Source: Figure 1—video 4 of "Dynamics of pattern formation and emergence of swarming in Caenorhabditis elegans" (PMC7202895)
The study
The authors film large numbers of C. elegans crawling on agar plates and ask how oxygen, bacterial food and worm density affect their movement and distribution, using experiments and a mathematical model.

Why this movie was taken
Bacteria use up oxygen, so the effect of food and the effect of low oxygen are hard to separate. Here a piece of agar containing sodium sulphite (Na2SO3), a chemical that removes oxygen from the liquid on the agar surface, is used instead of bacteria, in a bacteria-free region. The view is a single greyscale panel, with no fluorescent marker; the small dark wavy lines are worms. No chunk is present in the first frame; the large round disc near the centre of the last frame is presumably the chunk. The strain, frame interval and scale are not given for this movie, and no clock or scale bar is seen in the first and last frames.

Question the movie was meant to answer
Does local chemical removal of oxygen, without bacteria, change where the worms are and how they move, and if so, where?

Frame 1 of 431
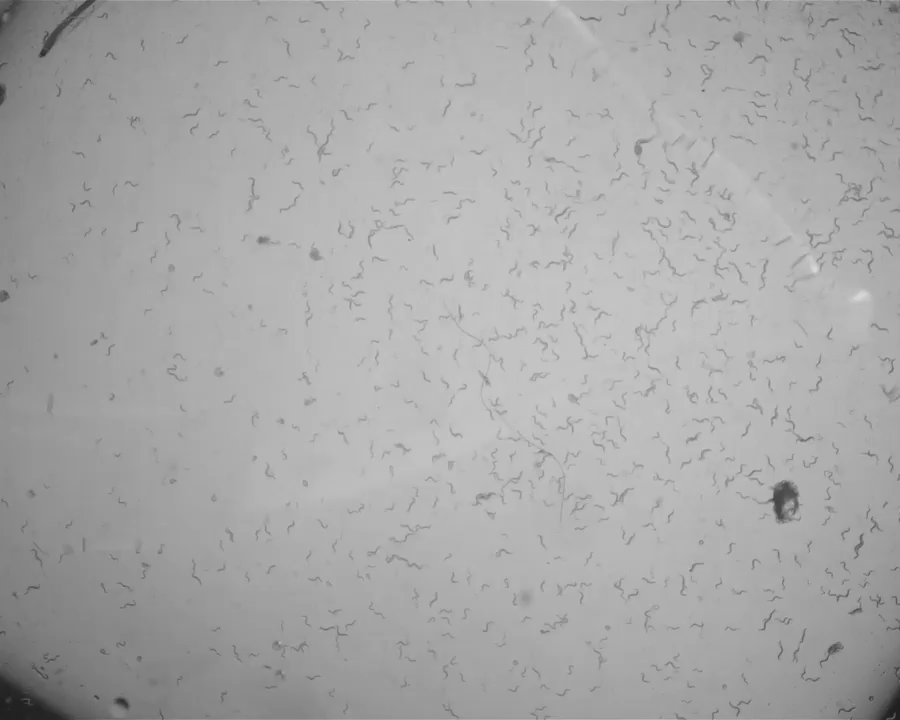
The system is a crowd of several hundred C. elegans crawling on bare agar, each breathing by diffusion through its cuticle and the thin liquid film around it. A worm moves by passing dorsoventral bends along its body, and the sinuous postures here fit that crawling gait, though one frame cannot show speed. From other work, URX, AQR and PQR neurons respond to rising oxygen through soluble guanylate cyclases, BAG neurons respond to falling oxygen, and worms often prefer levels well below the 21% of air. By adjusting speed, reversals and turns, they can collect in such places. Bacterial lawns lower oxygen but also supply food and odours; sulphite should consume oxygen without those cues, although its salt and osmotic effects could also matter.

At this point no chunk is present, so the worms are presumably near atmospheric oxygen throughout. They are spread over the whole surface, mostly singly, with only small contacts or tangles and no large aggregate. Their density is already uneven, higher through the centre and one side than on the opposite side, and a few lie along a fine line that is probably a scratch or groove in the agar. Any later accumulation must be judged against this patchy baseline.

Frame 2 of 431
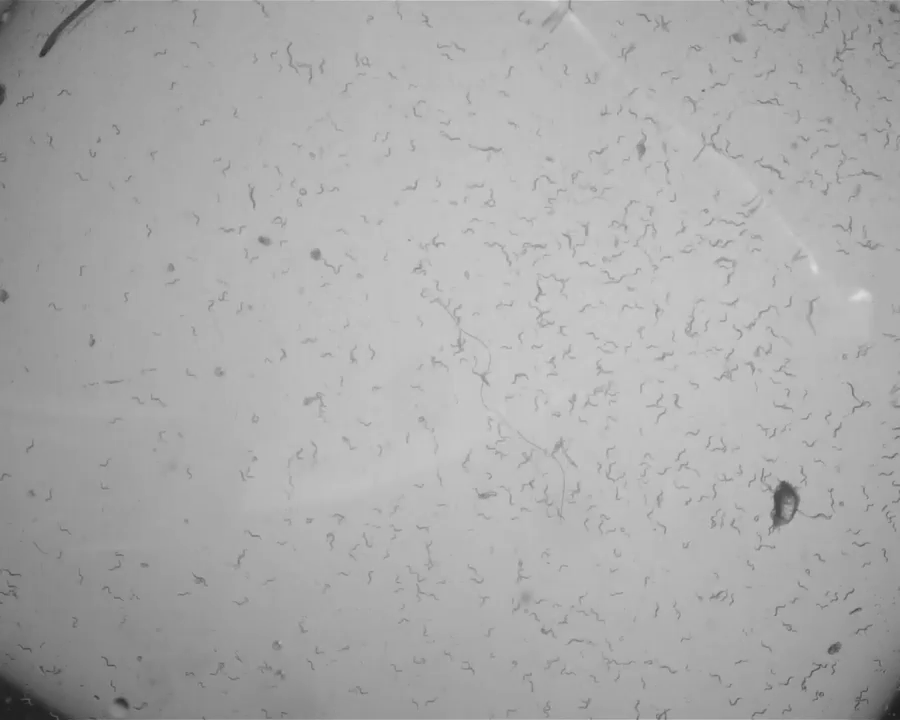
The worms are roaming actively while the oxygen is still presumably that of air. Almost no worm can be matched to its earlier position, so most have probably crawled at least a body length between frames. Paths and speeds therefore cannot be read from this pair. Such broad movement fits food-deprived worms, which in other work alternate forward runs with reversals and turns. Near-atmospheric oxygen, signalled by URX and its partner neurons, could add to their activity, but this frame cannot separate the two.

Contacts are short-lived: the small tangle near the crowded edge has come apart, while other worms now touch elsewhere, including at a bend in the fine groove. These look like chance encounters or brief pauses at surface features, not stable aggregation. The population still favours the centre and the same side, with no new focus and no chunk present, so this is baseline redistribution and not a response to sulphite.

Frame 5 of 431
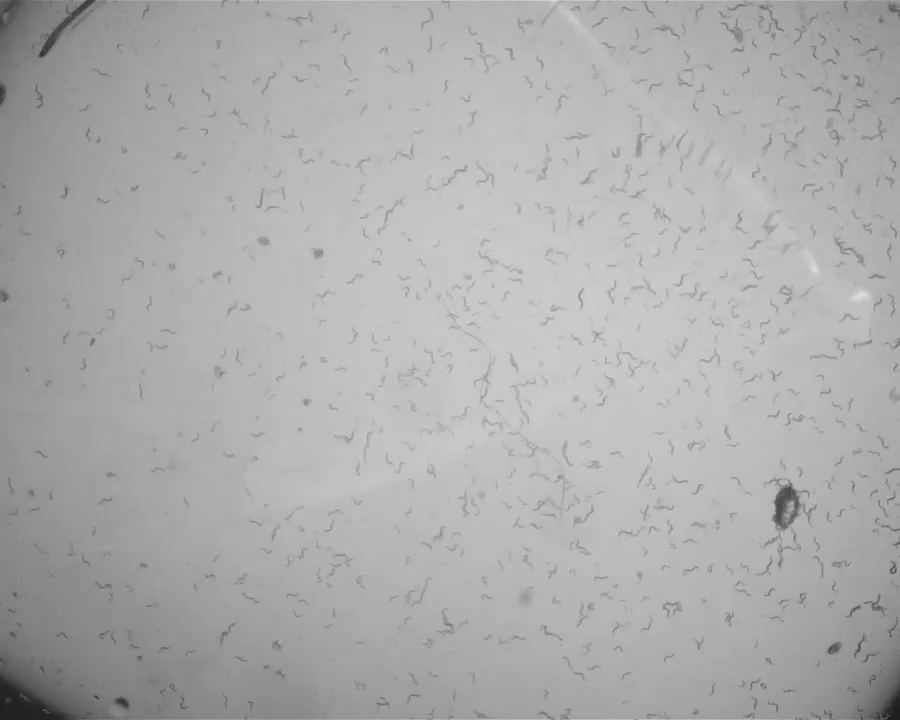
The worms keep roaming as individuals, and their uneven spread holds steady before any local oxygen sink has been introduced. A knot of touching worms forms within the denser region and is gone by the current frame, so contacts break up freely. Runs broken by turns should slowly even out density, because more worms leave a crowded area than enter it. Yet the crowded side still carries about three times as many worms as the sparse side, the same as at the start, so either too little time has passed or something keeps feeding or holding worms there. Any later gathering must be judged against this standing gradient.

Several worms now fringe the dark body on the crowded side, some with their bodies extending from its ends. If it is a lump or a tear in the agar, its edge could hold worms through touch or trapped moisture; a food residue is another possibility. The gathering is small and may be chance. With the sulphite chunk still absent, it says nothing about attraction to low oxygen.

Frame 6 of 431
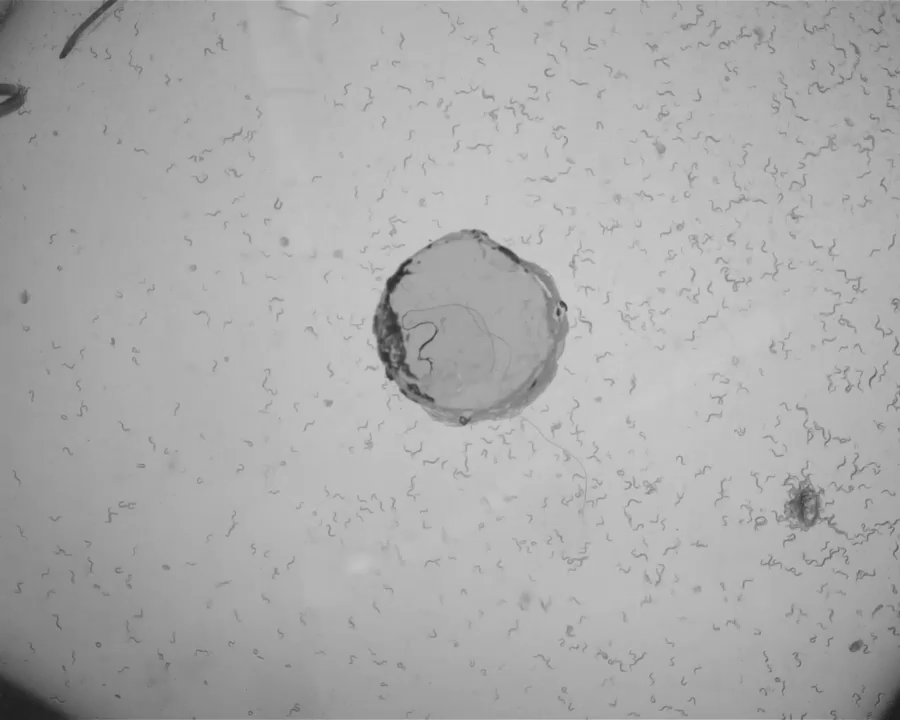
The worms now have a presumed oxygen sink among them, but they have not visibly gathered at it. The agar chunk has been set down near the middle of the field, over ground worms were using. Sulphite diffusing out should react with dissolved oxygen and become sulphate, while air keeps resupplying the thin surface film, so any low-oxygen zone probably starts small and close to the chunk. The worms next to its rim are still mostly single, with no ring of them. The dark patches on the rim look like rough or folded agar, not packed worms. Any worms beneath it are hard to see, so few there does not show avoidance.

The sparse and crowded sides persist, although the plate has shifted slightly and handling may have provoked reversals or turns. More worms now bristle around the dark body on the crowded side, making chance less likely than I suggested. Being far from the chunk, that gathering probably reflects touch, moisture or food residue.

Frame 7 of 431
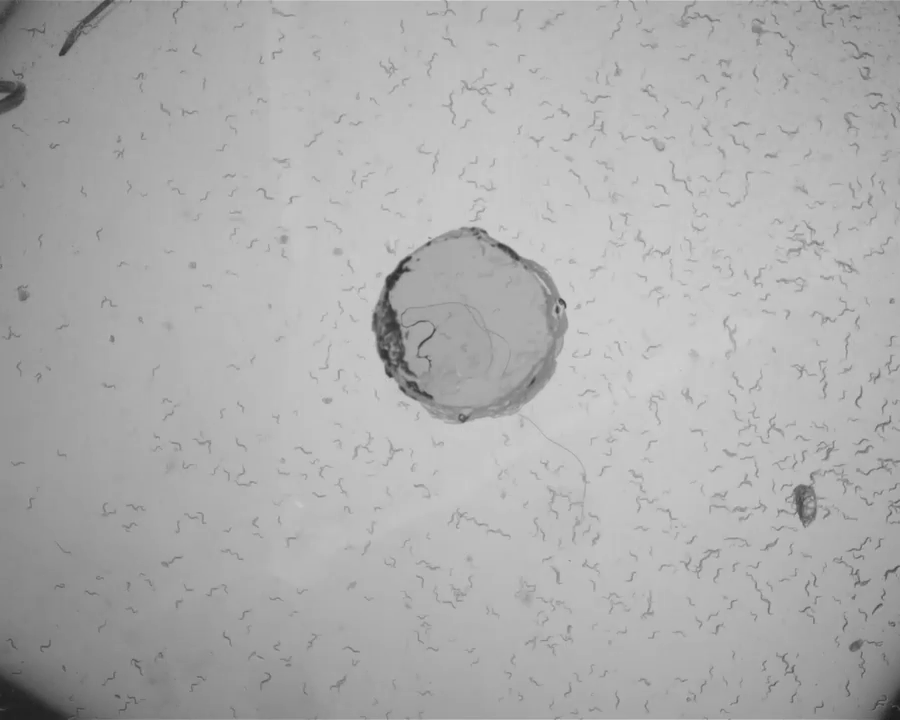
The worms have abandoned the gathering at the dark body on the crowded side, leaving only a few touching its edge while many crawl singly nearby. I suggested that touch, moisture or food residue was holding them there, but dispersal within one frame interval argues against a strong, lasting hold, although so few worms match their earlier positions that this interval may be a long one. Handling during chunk placement may have stirred them up, or worms sheltering in a crack may have come out, though no worm can be followed leaving. More bodies nearby now show open waves and fewer tight curls, which would fit forward runs resuming after disturbance-induced turns.

The sulphite chunk still has no ring of worms. The agar just below it and toward the sparse side is somewhat emptier than before, but such gaps arise from roaming alone. Oxygen loss is probably still confined close to the chunk, so the distant dispersal is unlikely to be an oxygen response, and neither attraction nor avoidance is established at the rim.

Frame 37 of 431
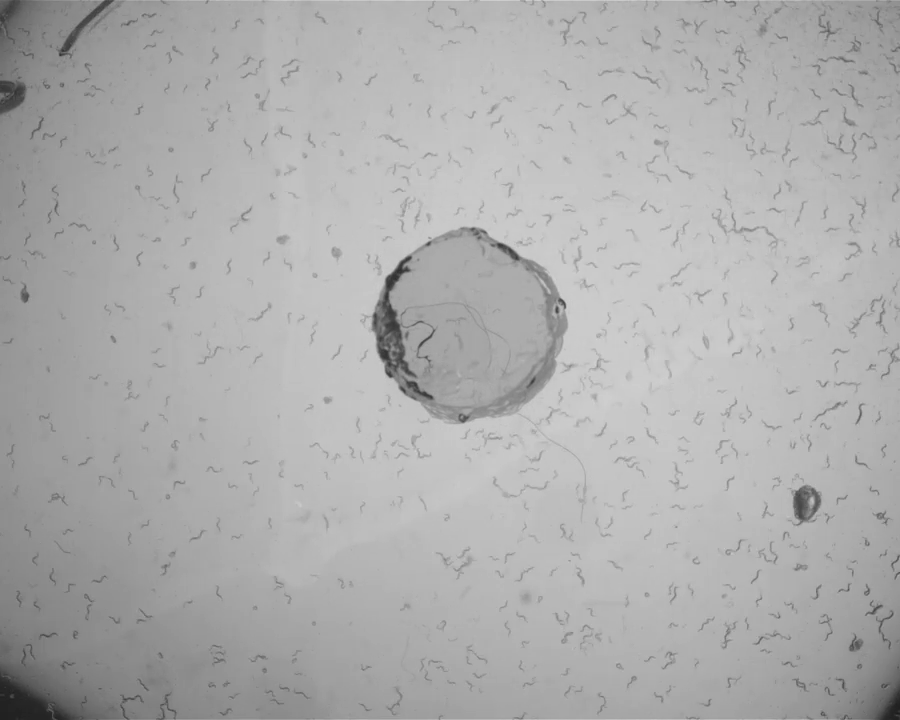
The worms have begun to collect around the sulphite chunk, not at its rim but in a faint band one to three body lengths out. Since frame 7 this band has filled from slightly below the density of distant agar to about 1.7 times it, on the crowded-side flank first, then above and below; the sparse-side flank has not filled and the strip along the rim stays nearly empty. Natural patches elsewhere on the plate are as dense, so one frame proves little, but the steady rise and the shared stand-off are what an oxygen gradient with an avoided core would give; salt could do the same.

Lone worms that can be followed in the inner part of this band advance about a fifth less per frame than distant ones, so they crawl more slowly or reverse more often. The wider plate is also evening out, as roaming carries worms toward the sparse side.

I was wrong to call the dark body largely abandoned: its outline has changed from narrow to rounded, after a tail-like extension grew and disappeared, with worms still protruding from its edge. Worms probably make up part of it, perhaps packed in a pit or tear.

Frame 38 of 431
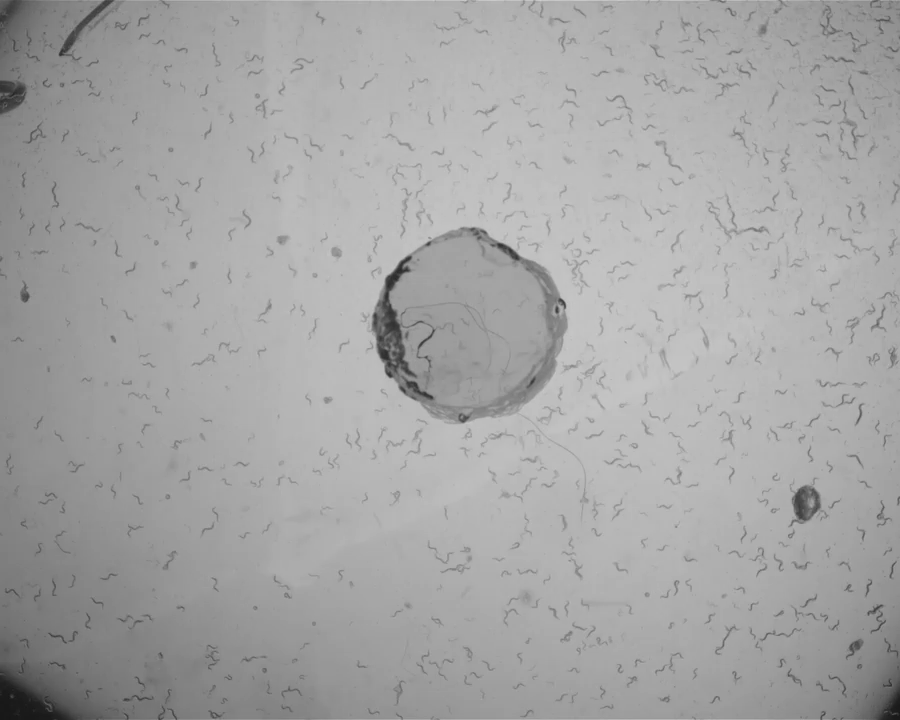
The worms on the sparse side are still exploring individually and are not heading for the sulphite chunk. Over this single frame many can be paired with their earlier positions, shifted by about half a body length. Neighbours go different ways, some toward the chunk and some away, as expected from unsteered runs beyond the reach of any oxygen gradient. Worms everywhere have matched their previous positions this well since about frame 15, when the match improved abruptly; the earlier frames were therefore probably spaced further apart in time, and the worms need not have slowed.

A few small contacts persist, including a stack of worms near the lower edge of the sparse side, so not every contact breaks up within one frame. They lie far from the chunk, so chance collision or brief pausing is more likely than oxygen.

Around the chunk the faint band persists at nearly twice the density of distant agar, on the crowded-side flank, above and below, with the rim strip still nearly empty. It is made of single worms rather than a packed ring, so each animal is probably detained only briefly as it passes.

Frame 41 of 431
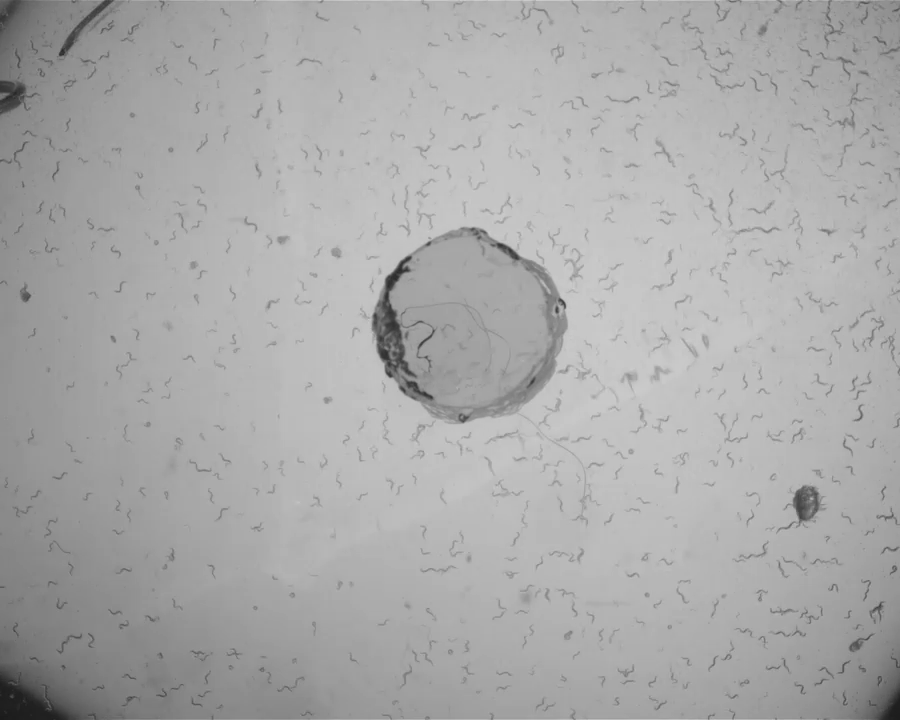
The worms are still mostly single, but the sulphite chunk is now clearly the place around which they thicken. In the band one to three body lengths from its rim they are about twice as dense as on distant agar, above, below and on the crowded-side flank alike, while the sparse-side flank remains no denser than its surroundings. The inner strip is still nearly empty. Worms thus probably turn back close to the chunk and linger just outside; worms beneath the chunk are too faint to judge well.

Contacts elsewhere keep turning over. The stack on the sparse side, which I noted as outlasting one frame, has now opened into separate worms, and the branched tangle above the chunk's crowded flank has loosened, leaving a few worms in line. Such brief contacts fit collisions or pauses better than stable aggregation.

At the dark body, more thin worm-like ends now project around the edge while its rounded outline barely changes. Worms are probably probing, entering or leaving a pit or lump there. Because its fringe has filled and emptied before, touch or shelter could explain the visits without any effect of the distant chunk.

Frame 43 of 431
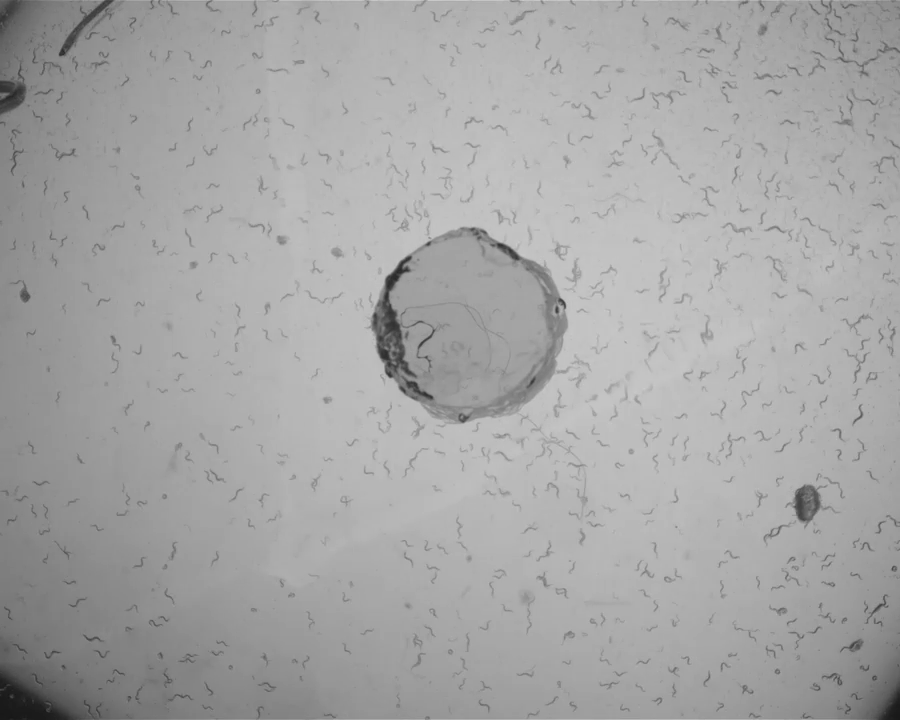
The worms' gathering around the sulphite chunk is now denser than any comparable patch elsewhere on the plate, so chance crowding no longer explains it. The band has risen to more than twice the density of distant agar, most on the crowded-side flank and just below the chunk. The animals stand off from the edge by a body length or more, so contact with the chunk is not what holds them; a sulphite-made oxygen gradient that slows or turns passing worms is likelier, with salt as the rival. Marks that shift within the chunk are probably worms seen through the agar, so those beneath are not as fully hidden as I said.

Beyond the crowded-side flank, smudged worm-like shapes fade while sharper bodies appear around them. Worms there were probably in a thin liquid film that is soaking in or drying, though an optical effect is possible.

At the dark body, fewer short ends project and worms trail away from its lower edge, favouring brief visits. One large worm nearby barely moves, so not every animal is travelling.

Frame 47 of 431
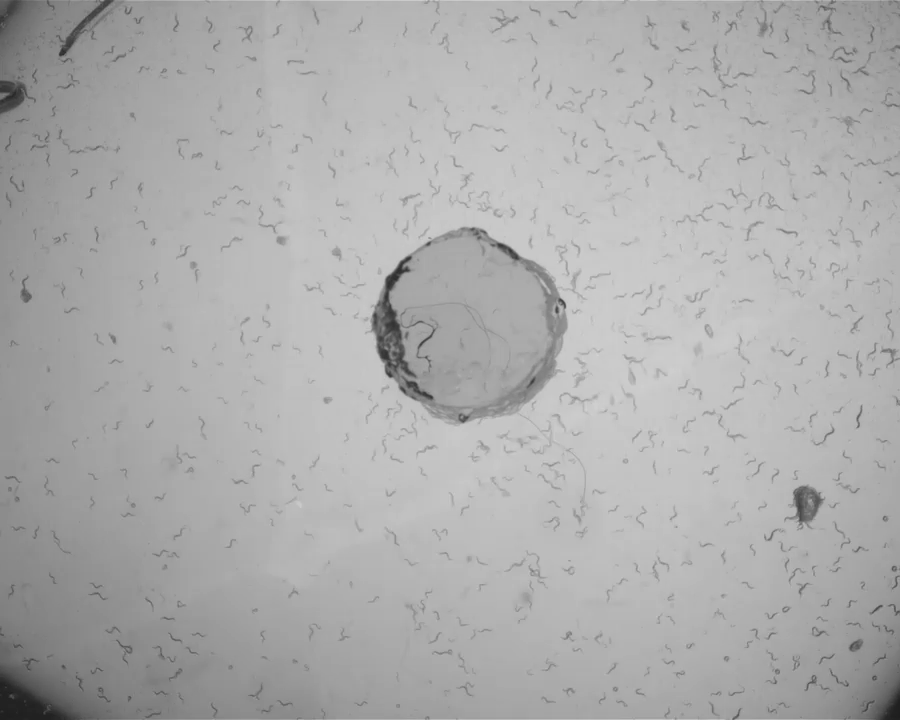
The worms are accumulating steadily around the sulphite chunk, although each is still mostly single. The band has reached about two and a half times the density of distant agar, with similar crowding above, below and on the crowded-side flank, and the rim strip still nearly empty. The agar just outside the band is no denser than the rest of the plate, so the chunk does not pull worms in from afar; roaming animals more likely wander in and leave less readily. A shallow oxygen gradient that makes worms slow or turn would do this, and so could salt. Marks beneath the chunk have changed again, supporting worms moving there.

I called the smudged worms beyond that flank fading too soon: at least two change shape while staying almost in place. They are probably flexing in liquid or below the agar surface, unable to crawl away.

At the dark body, the trailing worms bundled, stretched from its lower edge and have now separated, while its outline has broadened at one end. This strengthens the idea that live worms form part of it.

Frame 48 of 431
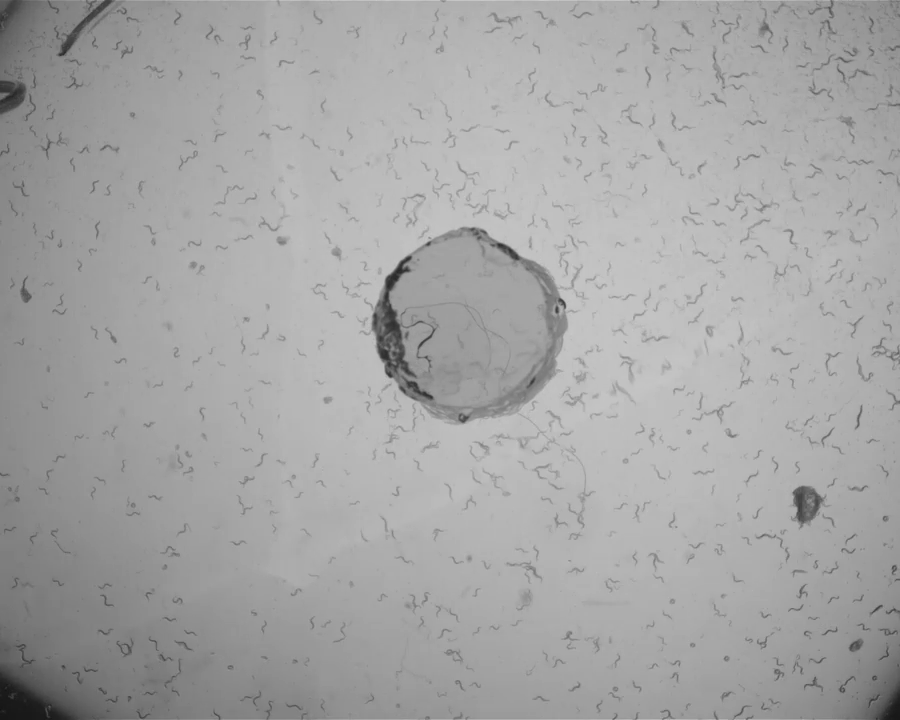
The worms around the sulphite chunk are still moving, but as a group they hold their ground, as they have over the preceding frames. Just off the lower rim, a small knot has opened into a loose ring of touching worms in almost the same place, while neighbours shift and a few line up beside it. If oxygen is dipping here, slower runs and more turns could retain worms without stopping them. The band is loose and broken but follows the chunk on three sides, a body length or more from its edge, which a chance cluster would not do.

Contacts farther away also last. Worms remain bunched at the end of the fine groove, and the stack below it has uncoiled only partly, so collision, touch or moisture can hold worms too.

Beneath the chunk, faint bent shapes near its lower edge have rearranged, while another mark barely moves and may not be a worm. The smudged bodies beyond the flank change posture again with little travel, in keeping with flexing in place. The dark body has hardly changed.

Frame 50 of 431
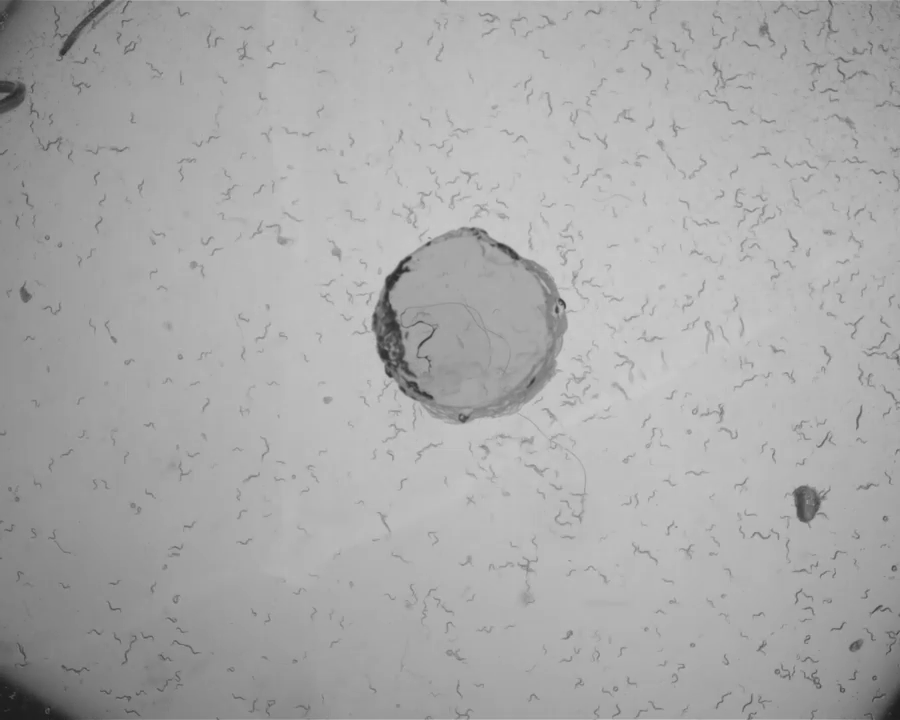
The worms near the sulphite chunk keep exchanging partners while still occupying the same band, so what is retained is a loose crowd, not fixed clumps. The ring of touching worms just below the chunk has broken up, yet several still lie nearby, and the flank on the crowded side is now the densest part of the band. At well over twice the density of distant agar, and denser than any natural patch on the plate, the band is no longer explained by chance. Because the worms stand clear of the rim, contact with moist chunk agar is a poor explanation as well; slower runs and more turns in a shallow oxygen gradient remain likeliest, with salt unresolved.

Just beyond that flank, the smudged worms bend or straighten with little travel, again suggesting animals held in liquid or below the surface; they should not be counted as choosing low oxygen.

At the dark body, the short fringe has mostly disappeared, leaving a smoother outline with a few worms at its edge. Worms have probably crawled out or drawn inside, and the body's core persists without them. Two large worms in that region again barely move.

